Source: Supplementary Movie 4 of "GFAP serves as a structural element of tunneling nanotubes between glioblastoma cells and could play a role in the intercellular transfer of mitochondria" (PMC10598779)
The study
The authors examine tunneling nanotubes (TNTs), thin F-actin-containing membrane bridges between distant cells, in cultured human U87 glioblastoma cells, with and without cell stress.

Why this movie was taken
It is the treated half of a pair, with an untreated control in Movie 3. Cells received the pro-apoptotic drug staurosporine (the methods give 2 µM for 2 h) and were filmed live by widefield fluorescence. MitoTracker Red CMXRos (red) labels mitochondria; CellMask Green Actin Tracking Stain (green) labels F-actin. This is a single panel, 205 by 246 pixels, 86 frames, apparently an enlarged region. The methods state one image every 5–7 s; the interval for this file is not given. No clock or scale bar is visible in the frames supplied.

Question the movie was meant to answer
How do labelled mitochondria behave in staurosporine-treated cells and in any thin connections between them?

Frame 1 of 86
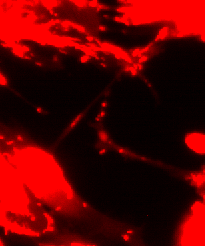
U87 glioblastoma cells put out thin, actin-supported processes, and some of these become tunneling nanotubes that join one cell to another. Mitochondria normally travel along cell extensions on motor proteins, and in apoptosis-stressed PC12 cells they have been filmed passing along nanotubes from healthy neighbours (PMC4572865). Staurosporine, a broad kinase inhibitor, drives cells toward mitochondrial apoptosis, so the experiment asks whether mitochondria still enter and move through these connections under stress. However, the files supplied as the untreated and treated movies are identical frame for frame, so nothing here shows which condition these cells were in. MitoTracker Red CMXRos accumulates according to membrane potential but then binds covalently and keeps its signal (PMC11083894), so signal alone doesn't prove that a mitochondrion is still energised.

At this point the cell bodies are packed with labelled mitochondria, too bright to resolve individually. A straight, thin process spans the gap between the lower-left cell and the site where processes from the upper cells converge. Partway along, it holds one elongated mitochondrion with two brighter beads, or two mitochondria lying end to end. Mitochondria also cluster at the convergence, and a short, curved process leaving it carries two separate puncta. The right-hand cell extends a thicker process with spaced mitochondria and a swollen, branched end; a short row of puncta lies between this end and the straight bridge, perhaps in a fainter continuation. Another process, from the left-hand cell, carries a punctum near its apparently free tip. Without visible actin signal, the bridge is only a candidate nanotube, and one frame cannot show transport or open-ended continuity.

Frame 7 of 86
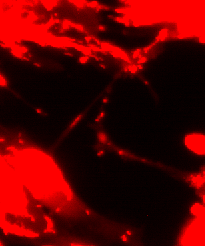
The cells move some mitochondria while the candidate nanotube's cargo holds still. In the short, curved process extending from the convergence, the outer of two mitochondria backs toward the inner one from about frame 3, and by frame 7 they lie together as one bright body. That is inward, probably motor-driven movement ending in contact; fusion can't be told from touching at this resolution. The bridge's elongated mitochondrion stays aligned with the bridge and its two beads keep the same spacing, so it is perhaps tethered, wedged or simply pausing. Most mitochondria in the right-hand cell's process also hold position.

In the short row beyond that process's swollen end, the leading punctum creeps toward the convergence, widening its gap from the others. This fits cargo inside a faint connecting process, although bending of the process could also shift it. A punctum along the lower-left cell's edge advances away from its dense mitochondrial mass in an uneven, stop-and-go way that resembles motor-driven transport, but the motor and track are unseen.

The lower right-hand cell's margin draws back slightly and its marginal lobe becomes more rounded and distinct. That could be early blebbing or ordinary edge remodelling, so it isn't yet evidence of apoptosis. No mitochondrion is seen entering another cell.

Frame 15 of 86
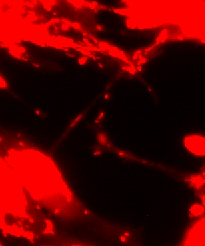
Mitochondrial transport continues and clearly runs both ways. In the short, curved process, the two mitochondria that met near its base now move outward as one compact body, with the largest step between frames 8 and 9, then slow to a creep until frame 12. The body drops back partway by frame 14 before edging outward again. The process itself barely bends, so the cargo is moving within it. Such reversals typically reflect opposing motors, such as kinesin and dynein on microtubules, though actin-based movement is also possible and neither track is labelled.

The leading punctum beyond the right-hand cell's process keeps creeping toward the convergence while the pair behind it stays put, which strengthens the case for cargo advancing along a faint strand. The bridge's elongated mitochondrion still shows no clear advance, so any arrest is local rather than a cell-wide loss of motility.

The lower right-hand cell's lobe pinches away from the brighter cell mass, leaving a dark gap by about frame 13, and the mass itself draws back. This is consistent with blebbing or edge retraction, which untreated cells also show. No transfer between cells is seen.

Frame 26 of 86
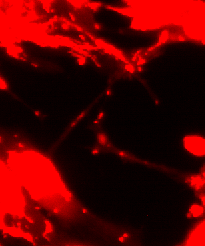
The bridge's mitochondrion begins to pull apart. Its lower bead stays in place while its upper bead advances along the candidate nanotube toward the convergence, so their spacing grows from about 7 to 11 pixels and the middle dims. One organelle may be stretching or constricting, or two lying end to end may be separating; fission isn't shown.

The mitochondrial body in the short, curved process completes its run to the apparently free tip. It advances quickly at first, almost pauses from about frame 17 to 22, then steps outward at frame 23 and stops. Delivery to a blind end would be ordinary transport within a protrusion rather than intercellular transfer. In the opposite direction, a small mitochondrion leaves the convergence at about frame 17 and runs back beside the upper-left cell's bundle.

A dim membrane web fills in beside the bridge, whose upper end now bends where it meets the leading punctum. That punctum moves slightly closer to the convergence, then holds. Because the bend and punctum coincide, two adhering strands may be zippering together and carrying their junction along, which weakens the case for cargo sliding along a faint strand.

The upper-right and lower-right cell margins draw back modestly, consistent with contraction. No transfer between cells is seen.

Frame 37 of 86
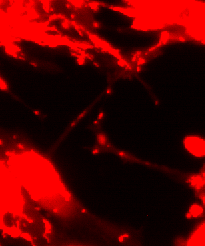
The upper-left cell is drawing mitochondria back from the convergence toward its body. The dense bundle in its converging process starts to slide at about frame 26 and moves steadily through the interval, leaving a thinner, tapering end where a bright clump sat. The neighbouring cluster on the upper-right side and the dim membrane web barely shift, so this isn't wholesale retraction of the junction. The bundle's coordinated slide probably reflects dynein-driven transport or contraction of the cytoskeleton carrying the network. Perinuclear clustering of mitochondria occurs in hepatocytes stressed by cadmium (PMC10604759), but can't be established here.

Beside it, the web thins into a fork, one arm running to the convergence and another steeper, with the leading punctum at their meeting point with the bridge. The punctum inches slightly closer to the convergence and then holds, favouring cargo lodged at a strand junction, consistent with zippering.

In the bridge, the upper bead edges a little farther from the lower one and the stretch between them keeps dimming. That suits thinning of one mitochondrion or separation of two; either way the lower end stays held. The mitochondrial body at the short process's tip remains parked. The lower-right cell shows a dim marginal bulge, possibly a bleb. No transfer is seen.

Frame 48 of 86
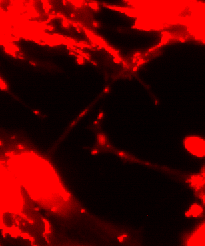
The strands at the junction straighten, probably as tension redistributes among them. The punctum at their meeting point holds until about frame 44, then shifts sideways, without getting nearer to the convergence. It now lies on a nearly continuous line from the candidate nanotube into one arm of the fork, while the steeper arm fades. Because punctum and strand alignment change together, cargo carried by a moving or adhering junction still fits better than independent transport, though a short slide is possible.

The upper-left cell's bundle keeps sliding back toward its body, more slowly than before. Meanwhile a mitochondrion at the edge of the upper-right cluster creeps into the convergence, mostly after frame 39, ending close to the bundle's tapered end. These opposing movements argue against simple drift, but proximity doesn't show that the mitochondrion crossed a membrane.

Within the bridge, the upper bead moves on slowly toward the junction while the lower bead stays, so something is advancing inside the candidate nanotube. Uniform stretching of the bridge can't explain it: the beads' spacing has about doubled since the start, while the bridge has not come near doubling. The mitochondrial body at the short process's tip stays parked. The lower-right cell's dim bulge becomes less evident, consistent with reversible blebbing or edge remodelling. No transfer is demonstrated.

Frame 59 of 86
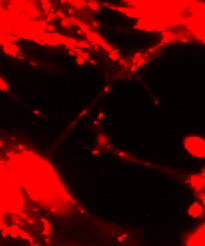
The lower-left cell now sends mitochondria along its edge, away from the dense perinuclear mass. A thin labelled strand extends from the mass at about frame 54, within a single frame interval, toward the punctum that moved out earlier. At the same time a dimmer satellite appears on that punctum's inner side and steps toward the strand. The gap narrows from both sides, fitting mitochondria moving or stretching along a shared cytoskeletal track, though the track is unlabelled and neither fusion nor fission is shown.

The upper-left cell's bundle keeps sliding back, but its tapered end lags, so a dimmer stretch opens behind the bundle's bright clump. The network is probably being stretched, with its tip anchored near the convergence. The mitochondrion at the edge of the upper-right cluster shifts little, so its advance has stalled without visible transfer.

In the now straight bridge, the upper bead finishes its advance at about frame 57, still well short of the junction. The stretch between the beads has dimmed almost to the level of the empty bridge, so they now look like two bodies, unless a very thin tubule still links them. The junction punctum and the mitochondrial body at the short process's tip hold. One lower-right mass rounds up slightly, consistent with contraction or blebbing.

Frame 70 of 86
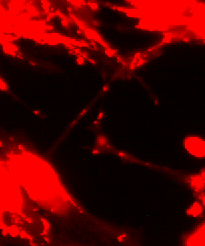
The lower-left cell's edge mitochondria form an almost continuous file: the thin strand leaving the dense mass lengthens again after about frame 64 and nearly meets the outlying punctum's satellite by frames 68 to 70, while the punctum itself barely moves. Mitochondria are probably extending along a peripheral cytoskeletal track; end-to-end contact and fusion look the same at this resolution.

The upper-left cell continues to draw its bundle's bright clump back, while the beaded tip lags near the convergence. The lengthening, thin stretch supports a network under tension with an anchored end. Opposite it, the foremost mitochondrion of the upper-right cluster shifts slightly sideways and lines up with its neighbours into one elongated body, through contact, fusion or overlap. Its earlier advance therefore hasn't led to visible crossing.

The junction punctum shifts slightly sideways together with the faint steeper arm, again favouring cargo carried by the junction. In the bridge both beads now hold their places and spacing, so the earlier advance has stopped partway. The mitochondrial body at the short process's tip remains parked. One lower-right mass becomes more irregular, consistent with surface remodelling or blebbing.

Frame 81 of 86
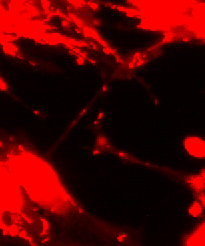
The lower-left cell's mitochondrial file comes apart again, so its contacts look reversible, favouring touching or overlap over lasting fusion. The strand's tip draws back at about frame 74 and reopens the gap, and the satellite closes up against the outlying punctum by about frame 80, while that punctum stays put. The leading mitochondria probably slid back along the edge toward the dense mass while the punctum remained anchored. In the upper-right cluster, the foremost mitochondrion rounds up and by about frame 78 again looks distinct from its neighbours, with hardly any net movement, so the elongated body seen at frame 70 was probably several mitochondria aligned. Division after a brief fusion can't be excluded.

The upper-left bundle's clump keeps drawing back, at roughly two-thirds of its previous pace, and spreads into a more elongated, lumpy form while its tip nearly holds. The junction punctum shifts marginally toward the steeper arm, again consistent with being carried by the junction. One lower-right mass rounds up again, fitting reversible contraction or blebbing. The bridge's two beads and the mitochondrial body at the short process's tip remain parked; no transfer is seen.

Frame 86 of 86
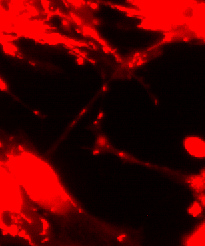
The upper-left cell goes on drawing its mitochondrial bundle back in these last five frames, slowly and at about the same pace as in the preceding interval, with the bundle's tip still near the convergence. Elsewhere the cells show no clear mitochondrial movement. If the interval was the 5–7 s given in the methods, that is only about half a minute, so the quiet fits the pauses seen earlier in this stop-and-go traffic. The gap in the lower-left cell's edge file neither closes nor widens. The junction punctum stays where the strands meet, with a faint strand still running toward the pair beyond the right-hand cell's process, as expected if tension on the strands is balanced.

Across the movie, the cells kept moving some mitochondria within their bodies and one short process. Inside the candidate nanotube, one bead stayed fixed while the other advanced toward the junction in the middle of the movie, then stopped partway. The bridge outlasted the recording without any visible transfer. Nothing here can tie the movement or the stop to staurosporine, because the supplied untreated and treated movies are the same recording. The label also can't show whether the parked bodies were tethered, wedged or depolarised.

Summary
The U87 cells hold dense mitochondrial networks and extend thin processes, one a candidate nanotube bridging the lower-left cell and a convergence of upper-cell processes. At 5–7 s per frame, which isn't confirmed for this file, the movie spans about 7–10 minutes. The files supplied as the untreated and treated movies are identical, so the cells' treatment is unknown.

The cells moved some mitochondria, in bouts. In a short process, the outer of two mitochondria backed into the inner one by frame 7; the joined body then ran outward, reversed (frames 12–14) and reached the apparently free tip at frame 23. In the bridge, one bead stayed fixed while the other advanced toward the junction (frames 15–57), more than doubling their spacing, then stopped. From about frame 26 the upper-left cell drew a mitochondrial bundle back toward its body, slowing to about a third of its initial rate but still moving at the end, while the bundle's tip lagged near the convergence. The lower-left cell extended a mitochondrial file along its edge (frames 54–70), which partly withdrew from about frame 74. The bridge and a neighbouring strand came to meet at a punctum and straightened by frame 48. The lower-right cell's margin drew back, mostly before frame 37, perhaps through contraction or early blebbing, but no cell visibly died.

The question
The movie answers only partly. It shows mitochondrial movement in the short process (frames 1–23), the upper-left bundle (26–86) and the lower-left edge (54–81). Within the candidate nanotube, one mitochondrial bead moves slowly away from the lower-left cell and from its partner (15–57), then parks with about a third of the bridge still ahead. The junction punctum shifts mainly together with the strands, so independent transport isn't established. I saw no mitochondrion pass between cells.

The movie cannot show what staurosporine does, because the same recording stands for both conditions; the original, distinct files are needed. It also cannot show that the bridge is an open, actin-containing nanotube, because no actin signal is evident, or that the mitochondria are still energised.

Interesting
First, the bridge's mitochondrion came apart into two beads (frames 15–57) while its lower bead held place, and the signal between them fell almost to that of the empty bridge. The bridge itself did not lengthen nearly enough to explain this. One organelle may have been pulled out or divided, or two may have separated. I'm confident of the separation, not its cause. Matrix photoactivation would test continuity, and Drp1 inhibition would test fission.

Second, the bridge bent where it met the neighbouring strand's punctum (frame 26), then straightened as the fork rearranged (frames 37–48). The strands may adhere and zipper, which could redistribute tension or build connections. I'm moderately confident. Labelling each cell's membrane differently and cutting one strand by laser would test this, and electron microscopy could show whether the lumens join.

Third, the upper-left bundle slid back while its tip lagged (frames 48–86), suggesting a mitochondrial network pulled against an anchor. The slide is clear, but the anchor is a guess. Imaging microtubules and actin while separately inhibiting dynein or myosin II would distinguish transport from contraction; a verified treated and untreated pair would show whether the drug matters.

